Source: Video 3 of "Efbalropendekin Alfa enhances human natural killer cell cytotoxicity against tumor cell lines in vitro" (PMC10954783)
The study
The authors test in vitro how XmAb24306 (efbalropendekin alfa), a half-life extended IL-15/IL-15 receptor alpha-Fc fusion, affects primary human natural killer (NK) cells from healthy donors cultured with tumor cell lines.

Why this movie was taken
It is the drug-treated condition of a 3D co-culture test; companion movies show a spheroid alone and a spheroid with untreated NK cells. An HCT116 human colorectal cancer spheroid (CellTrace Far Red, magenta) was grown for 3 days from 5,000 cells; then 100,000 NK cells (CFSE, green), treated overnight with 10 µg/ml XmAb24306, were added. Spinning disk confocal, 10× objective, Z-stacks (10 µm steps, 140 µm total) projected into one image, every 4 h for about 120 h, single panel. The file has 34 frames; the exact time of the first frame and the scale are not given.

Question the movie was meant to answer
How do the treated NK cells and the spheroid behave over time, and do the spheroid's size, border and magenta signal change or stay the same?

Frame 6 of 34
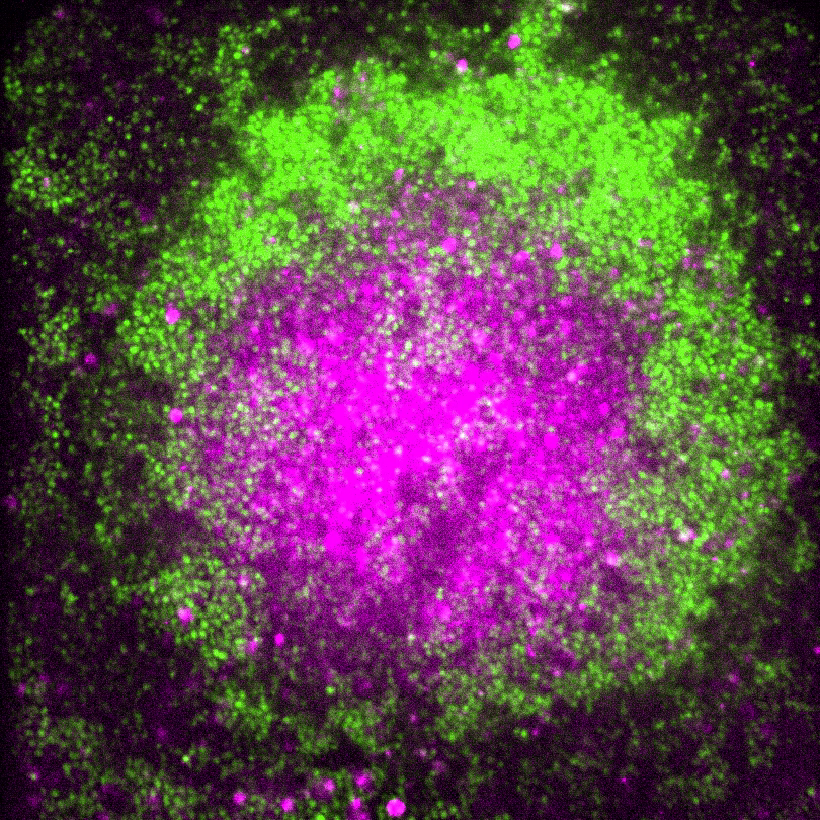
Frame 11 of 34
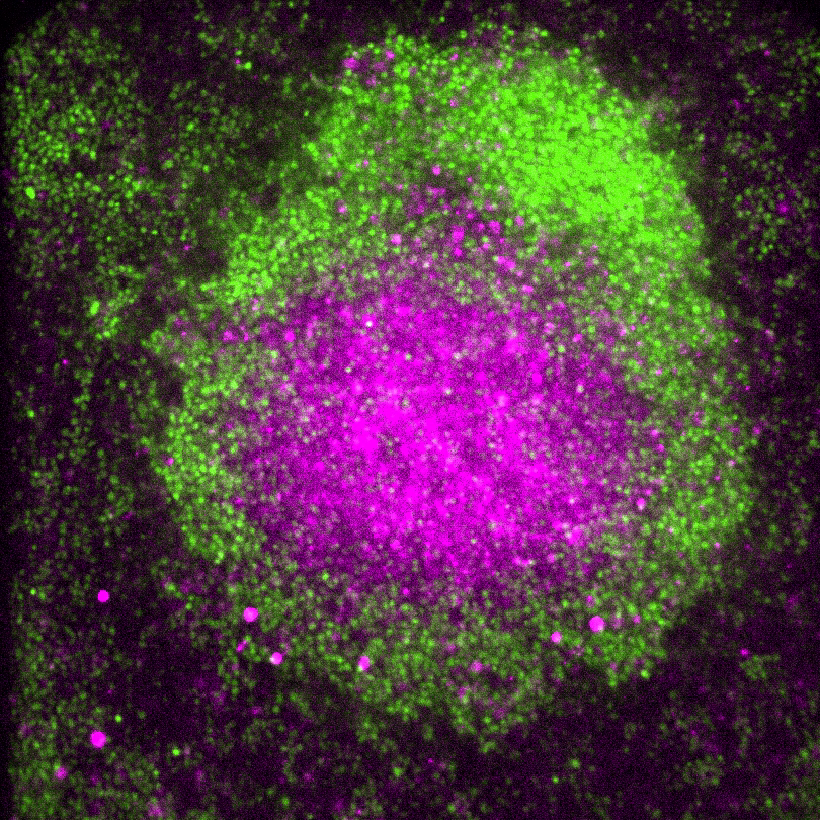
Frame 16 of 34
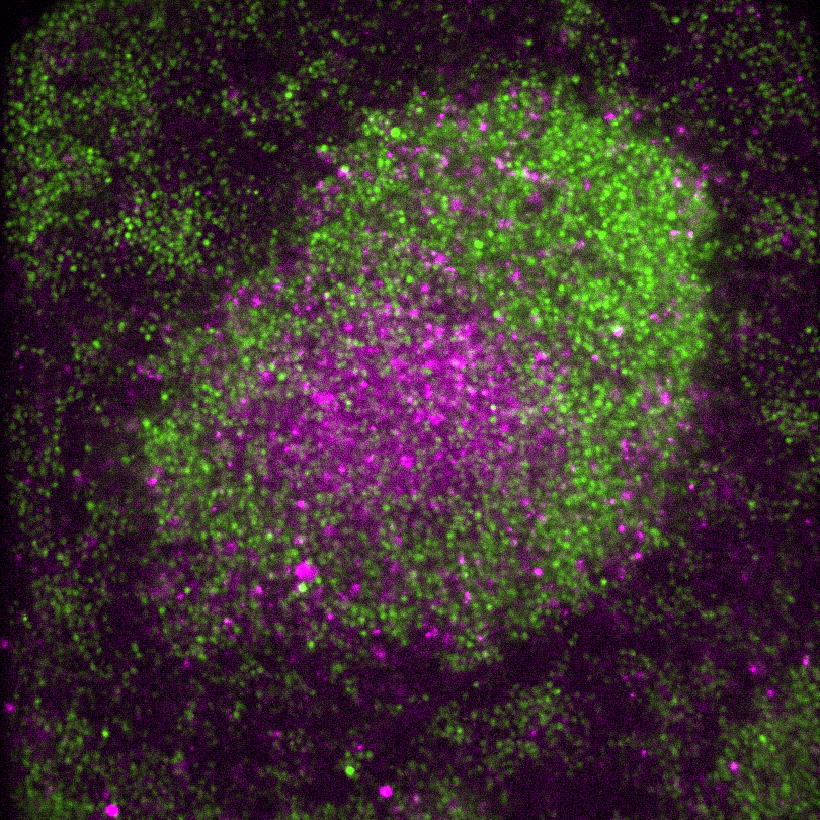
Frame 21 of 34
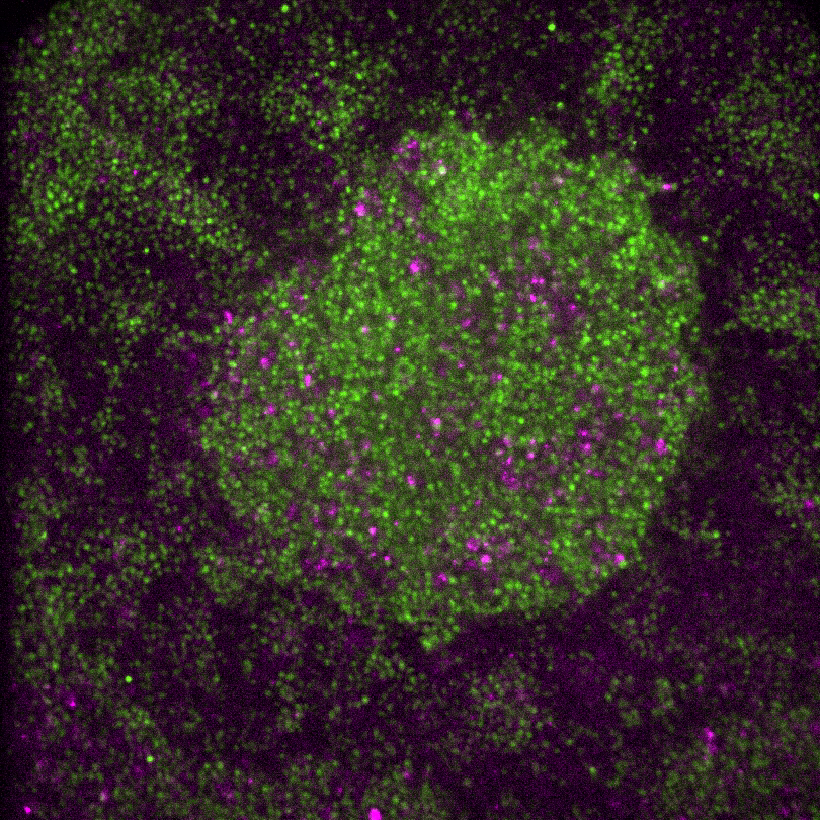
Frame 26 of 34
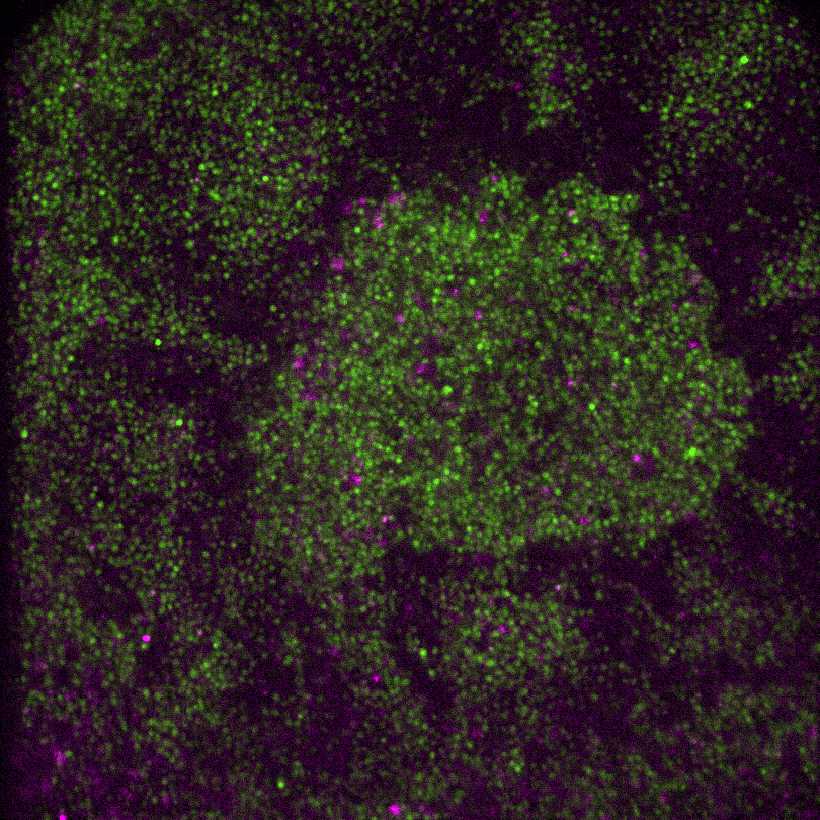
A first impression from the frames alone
The mixed aggregate turns inside out: NK cells take the center and Far Red spots line the margin. Seen: the tumor signal is central in frame 16, breaks into spots in frame 17, then forms marginal bands in frames 18-19 around a CFSE-rich center, and dwindles at the margins in frame 20. Simple death in place would more readily leave fading spots in the middle. Established: mixed cell populations can sort by differences in cohesion and tension, and aggregates can extrude dead cells. Inference: cohesive NK cells may be expelling corpses or weakly adherent tumor survivors. Faster loss of central spots, or masking by overlying NK cells, could look the same.

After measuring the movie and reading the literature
Fading tumor core unmasks an older outer halo
In the one drug-treated movie, tumor-dye spots at the edge look as if they were pushed out as immune cells took the middle, but a halo of such spots was there a day or more earlier and gained only a little while the bright tumor core lost nearly all its signal.

A tumor spheroid attacked by IL-15-agonist-treated NK cells seems to turn inside out: the magenta center vanishes and magenta spots line the edge. Does tumor material move outward? The direct tests (tracks, optical sections, a death dye, a second treated movie) cannot be run: spots cannot be matched across 4-hour gaps, only projections exist, and this is one aggregate. The mechanism is therefore untested.

The change at the center is plain. Far Red in the deepest zone falls from 168 at frame 10 to 76, 40, 25, 17 and 11 at frames 16-20, and CFSE there rises from 13 to 82 by frame 19. The reversal is slight: rim exceeds center in Far Red in 2 of 4 flagged frames (19, 20), in spot density in 2 of 4 (18, 20), in both only in frame 20.

The spots at the edge are not new. Away from the core, rim spots exceed the outside density in 9 of 9 frames 8-16, and brightened Far Red images show this halo beside the glaring core. This meets one of the first reader's own refutation conditions. About 86% of the core Far Red lost between frames 10 and 17 does not reappear elsewhere in the aggregate.

Some measurements go against a purely static halo. Rim spot density rises from 9.0 to 13.7 per 10,000 px by frame 18, and non-core Far Red from 1.9 to 4.3 units, partly because the shrinking core vacates ground. Fragments may thus join the halo from the core. In 4 of 4 frames 18-21 the remaining spots also avoid NK-dense zones, beyond rotation nulls. Sorting could do this; so could more complete killing where NK cells are dense, or signal loss in thick green regions.

In 2 of 2 controls the core persists, and the NK-free spheroid also has bright marginal spots, though larger ones.

The paper reports infiltration, mixing, border loss and falling Far Red; Fig. 2 plots totals only. The nearest paper opened recovers residual target cells from the periphery of NK-attacked spheroids; others describe edge-to-center killing and IL-15-boosted destruction of colorectal spheroids. What remains new is only the sequence in one aggregate.

Verdict: mostly an older halo unmasked as the core is lost (about 65%), with dispersal of core fragments the main rival (about 20%) and active expulsion unlikely (about 8%). Z-sections, a death dye and imaging every few minutes would decide.

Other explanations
1. Shedding or dispersal of core fragments into the halo, then clearance there (about 20% as main cause; a minor share is quite likely). For: rim spot density 9.0 -> 13.7 and non-core Far Red 1.9 -> 4.3 while the core shrinks, then decline after the core is gone. Against: the gain is at most about 14% of core loss; part of it is ground vacated by the shrinking core, where fragments may have stayed in place; a continuous flux larger than the net gain cannot be excluded.
2. Active inside-out sorting or expulsion by cohesive NK cells, the first reader's inference (about 8%). For: CFSE enters the center; spots avoid CFSE-dense zones in 4 of 4 frames 18-21. Against: halo predates the event, reversal passes both tests in only 1 of 4 frames, and patchy killing predicts the same avoidance.
3. Masking or projection effects as main cause (about 7%). Methods say maximum projection, legend says 'focused projections'. The core shone through NK cells up to frame 16, against simple masking; attenuation in CFSE-dense zones and chroma compression could still hide spots there and produce part of the avoidance.
4. Bleaching or display scaling alone: against, since Movie S1 lost about half its displayed in-mask signal yet kept its core; saturation in the main movie is about 0.1% by frame 16. In earlier frames saturation and core glare do help to hide the halo.

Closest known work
Nearest: PMC4422268 (passages read): NK cells gather around cervical cancer spheroids during destruction, and residual target cells are recovered in the washed-off peripheral fraction. Same: loose target cells around an NK-attacked spheroid. Different: tumor line, NK treatment, and no time course of the peripheral cells in the passages read.
PMC12293796 (passages read): NK cells kill breast cancer spheroids layer by layer from edge to center; same erosion, no remnant halo described.
PMC6417026 (passages read): IL-15 boosts T/NK infiltration and almost complete destruction of HT29 colorectal spheroids; same outcome, no marginal remnant described.
PMC7786051 (passages read): NK cells reach the center of DLD-1 but stay peripheral in SW620 spheroids; same infiltration.
PMC12520373 (passages read): radial death-dye profiles, center- or edge-peaked by cell line.
PMC10520685 (abstract opening only): neurons sort outward, glia inward; sorting precedent without killing.
Left as new: only the order in one aggregate (early halo, core loss, brief edge-bright remnant). Passages, not whole papers or their movies, were read.

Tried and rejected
My first claim that the rim gained nothing was too strong: raw counts and the mask-based outer sum looked flat or falling because the aggregate shrank; background-corrected densities rise by about half. Outside spots make up roughly a quarter of raw rim density at frame 10, so a check supersedes raw counts.
Registration tracking: unusable. NK cells carrying tumor dye: CFSE at Far Red spots is at or below, not above, random (-2.3 vs 0.7, SD 1.2, frame 18), so no support. Whole-mask spot/CFSE correlation in early frames is driven by the core and vanishes on excluding it. Automatic control masks are rough and one failed (other1 frame 17), so controls are qualitative. Halo results hold at spot thresholds 18, 25 and 35.

